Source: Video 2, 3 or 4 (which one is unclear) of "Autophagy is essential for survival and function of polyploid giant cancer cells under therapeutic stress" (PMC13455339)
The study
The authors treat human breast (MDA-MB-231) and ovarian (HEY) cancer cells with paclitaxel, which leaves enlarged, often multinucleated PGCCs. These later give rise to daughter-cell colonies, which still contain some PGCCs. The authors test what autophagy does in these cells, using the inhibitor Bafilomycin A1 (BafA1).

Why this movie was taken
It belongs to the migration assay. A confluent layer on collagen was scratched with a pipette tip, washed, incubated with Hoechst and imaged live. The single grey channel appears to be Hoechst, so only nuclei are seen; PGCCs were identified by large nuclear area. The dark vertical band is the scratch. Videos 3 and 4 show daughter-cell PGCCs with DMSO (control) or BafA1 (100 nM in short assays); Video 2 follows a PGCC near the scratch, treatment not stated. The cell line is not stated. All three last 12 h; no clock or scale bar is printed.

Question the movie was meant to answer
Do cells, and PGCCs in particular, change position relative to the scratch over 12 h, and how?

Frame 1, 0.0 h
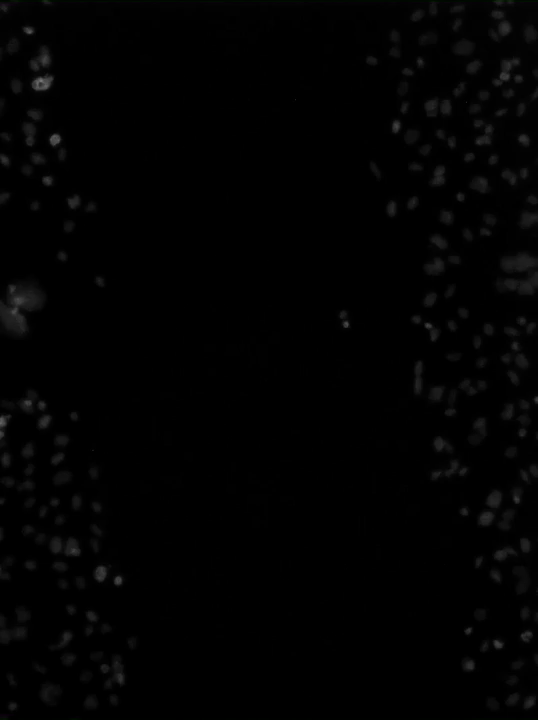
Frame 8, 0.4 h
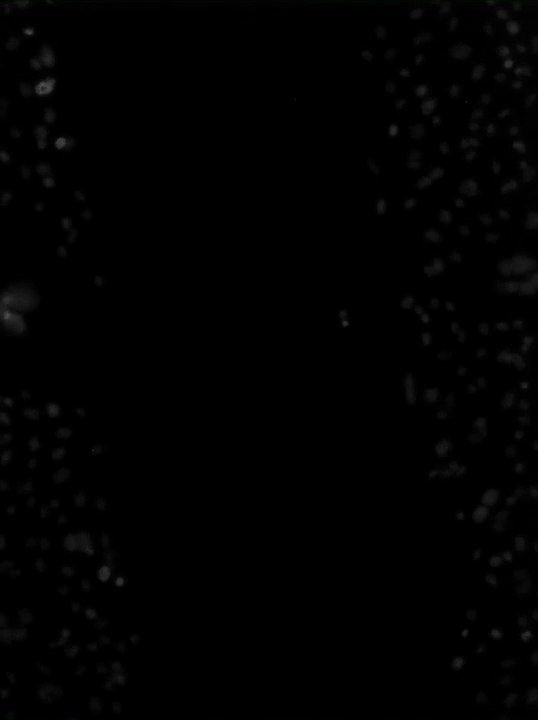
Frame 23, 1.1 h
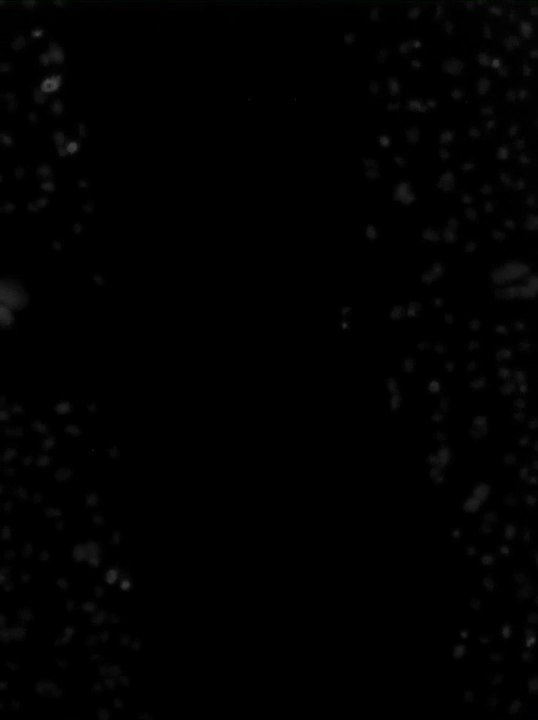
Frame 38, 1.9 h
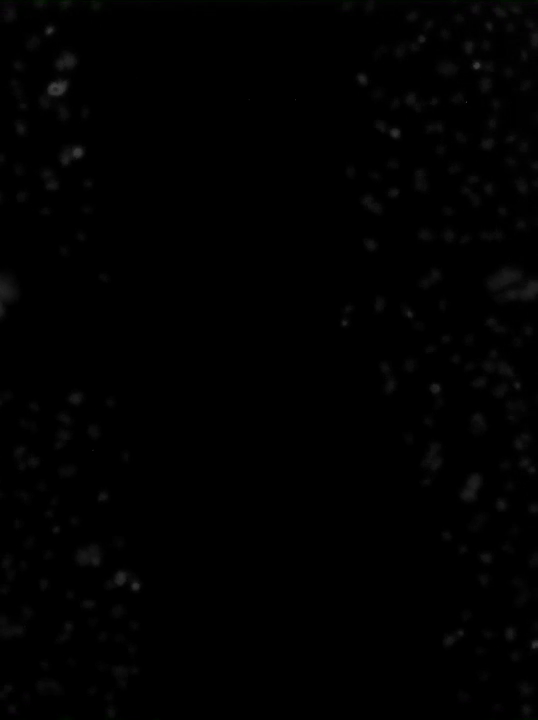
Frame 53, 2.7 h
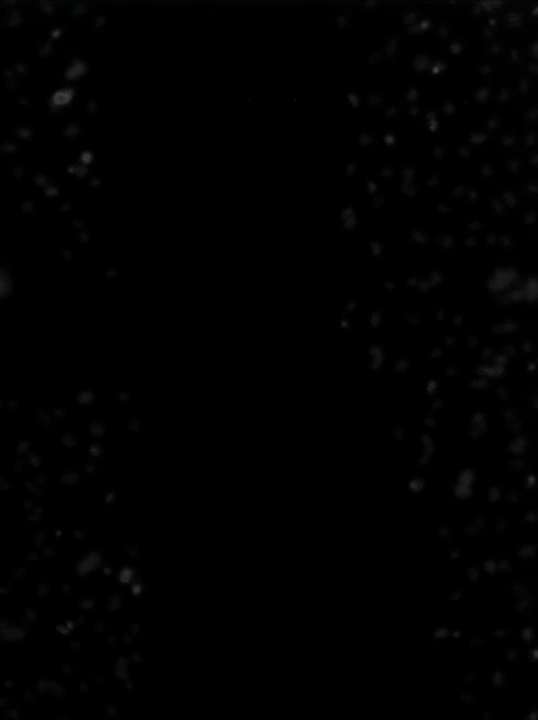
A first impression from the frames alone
Many nuclei rearrange from rows into a ring around an empty centre while the cell creeps woundward. Seen: the lobes form an elongated patch early, and from about 8 h they outline an arch or ring with a dim centre, most clearly at 10 to 12 h, while the group shifts toward the wound. Entry of the far side into view explains part of the change. Known: in multinucleate cells such as Langhans-type giant cells and osteoclasts, nuclei can be arranged peripherally around pooled centrosomes. Inference: a PGCC may organise its nuclei the same way. A central mass of autolysosomes pushing nuclei outward is an alternative and would be expected to be sensitive to BafA1.

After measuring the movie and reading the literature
Giant cancer cell's nuclei turn around a gap
Over 12 hours a cluster of nuclei, probably in one giant cancer cell, slowly turned together and closed into a nearly complete ring around a dark centre; the one cluster measured in a second movie also turned but formed no open ring.

What could not be tested comes first: there is no membrane, microtubule or lysosome label, no wider field, and one cluster per condition. Whether this is one cell, and what causes the arrangement, is therefore not shown.

Giant cancer cells left by paclitaxel often hold many nuclei. The first reader saw a cluster at the right of this Hoechst movie change from rows into a ring.

The ring is real, in 1 of 2 clusters measured. At 12 h, lobes enclose a dark oval centre, 0.10-0.33 as bright as the ring from 5.8 h on. The 'rows' are less secure: the first 53 frames are out of focus, the right side is outside the field until about 6 h, and already at 0 h the rows form a hairpin around a slit. After refocusing, the largest dark circle widened from 5 to 10 px radius by about 7.5 h, and extra blur did not remove this, but most of that widening happened while the cluster was cropped. With the whole ring in view the centre did not widen further, and by one threshold it shrank slightly. What continued was closure of gaps, from 30 to 34 of 36 sectors.

The first reader missed a turning of the nuclear group, seen in 2 of 2 clusters. Here it is counter-clockwise, about 50 deg after refocusing and 28 deg in the last 4.3 h. In the other Hoechst movie a compact cluster turns the other way by about 140 deg and opens no ring. Distant nuclei do not turn; near neighbours drifted weakly in the same sense mid-movie, far less than the cluster. In the main movie the steps are near the resolution of the method and some registration gains are small, so the direction is firmer than the exact angle.

The best account is one multinucleate cell whose nuclei turn around a non-nuclear domain (inferred). The source paper shows, without comment, a fixed HEY PGCC with a crescent of nuclei beside p62-positive puncta, a lead towards autophagic content; a pooled centrosome domain, as the first reader proposed, is equally open. File order and weaker closure (39% against 53%) suggest the BafA1 movie, but one cell per condition shows no drug effect.

The paper treats these movies only as migration. The nearest work I opened describes circular or horseshoe nuclei in Langhans cells; live turning and closure in these cells is what remains, and my searches matched poorly. Many cells with membrane, tubulin, centrosome and LAMP1 labels would decide it.

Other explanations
1. Cropping and refocusing account for all of the 'ring formation' (about 30%). For: both occur; hairpin at 0 h; no widening once the whole ring is in view. Against: centre widened after refocusing even with extra blur; sectors rose from 30 to 34 of 36 in full view.
2. Several small cells circling as a rosette (about 15-20%). For: no borders visible; one lobe much dimmer; neighbours turned weakly in the same sense mid-movie. Against: lobes keep fixed neighbours; no neighbour turning late.
3. Stage rotation (under 3%): distant nuclei -0.01 +/- 0.02 deg/step. Local tissue swirl (about 5%): neighbours -0.42 +/- 0.19 mid-movie is well below the cluster's -2.69.
4. Fusion of two clusters (about 10%). For: left mass and right arc look separate at 3-6 h. Against: side by side from the first frame and moving together.
5. BafA1-induced vacuole or autolysosome mass pushing nuclei outward (about 25%, untested). For: probable BafA1 movie; the other cluster stayed compact. Against: one cell each; the Fig. 6A(ii) crescent is not labelled BafA1.
6. One lobulated or doughnut nucleus (about 15%). For: a persistently holed nucleus lies at left of this movie. Against: lobes are separated by dark gaps that change.
Rivals overlap, so the figures do not sum to 100%.

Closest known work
Nearest opened: PMC9035892 (keyword passages): Langhans cells have nuclei in a circular or horseshoe pattern along the cell border, function unknown. Same: ring shape. Differs: macrophage-derived, and no live rearrangement or turning in the passages read. What is left as new: live turning of a nuclear group (2 of 2 clusters) and ring closure (1 of 2) in these cultures.
PMC13455339 (source, opened): same movies; static crescent only. PMC7725499 (keyword passages): osteoclast nuclear envelope as microtubule-organising centre; a possible mechanism. PMC2669054 (keyword passages): live video of multinucleate myxofibrosarcoma cells, failed cytokinesis; no arrangement dynamics in passages read. Not opened: PMC2225390 (floret-like giant cells), PMC10576317 (vimentin in PGCC daughters). Rotation of nuclei in single and fused cells is recalled knowledge; my searches did not retrieve it.

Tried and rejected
Segmentation with a large closing disc merged neighbours after frame 105 and failed on supplement-7; replaced by hand-interpolated ring centres (main) and local segmentation (supplement-7). Angles before frame 60 are unreliable, so I rely chiefly on frames 150-233. Core darkness alone depends on the assumed centre; the inscribed-circle test with added blur was preferred, but it too is limited by cropping before frame 128. Stage rotation rejected. A BafA1 effect is untestable with one cell per condition. Ten searches matched poorly, so absence from print is weakly supported.

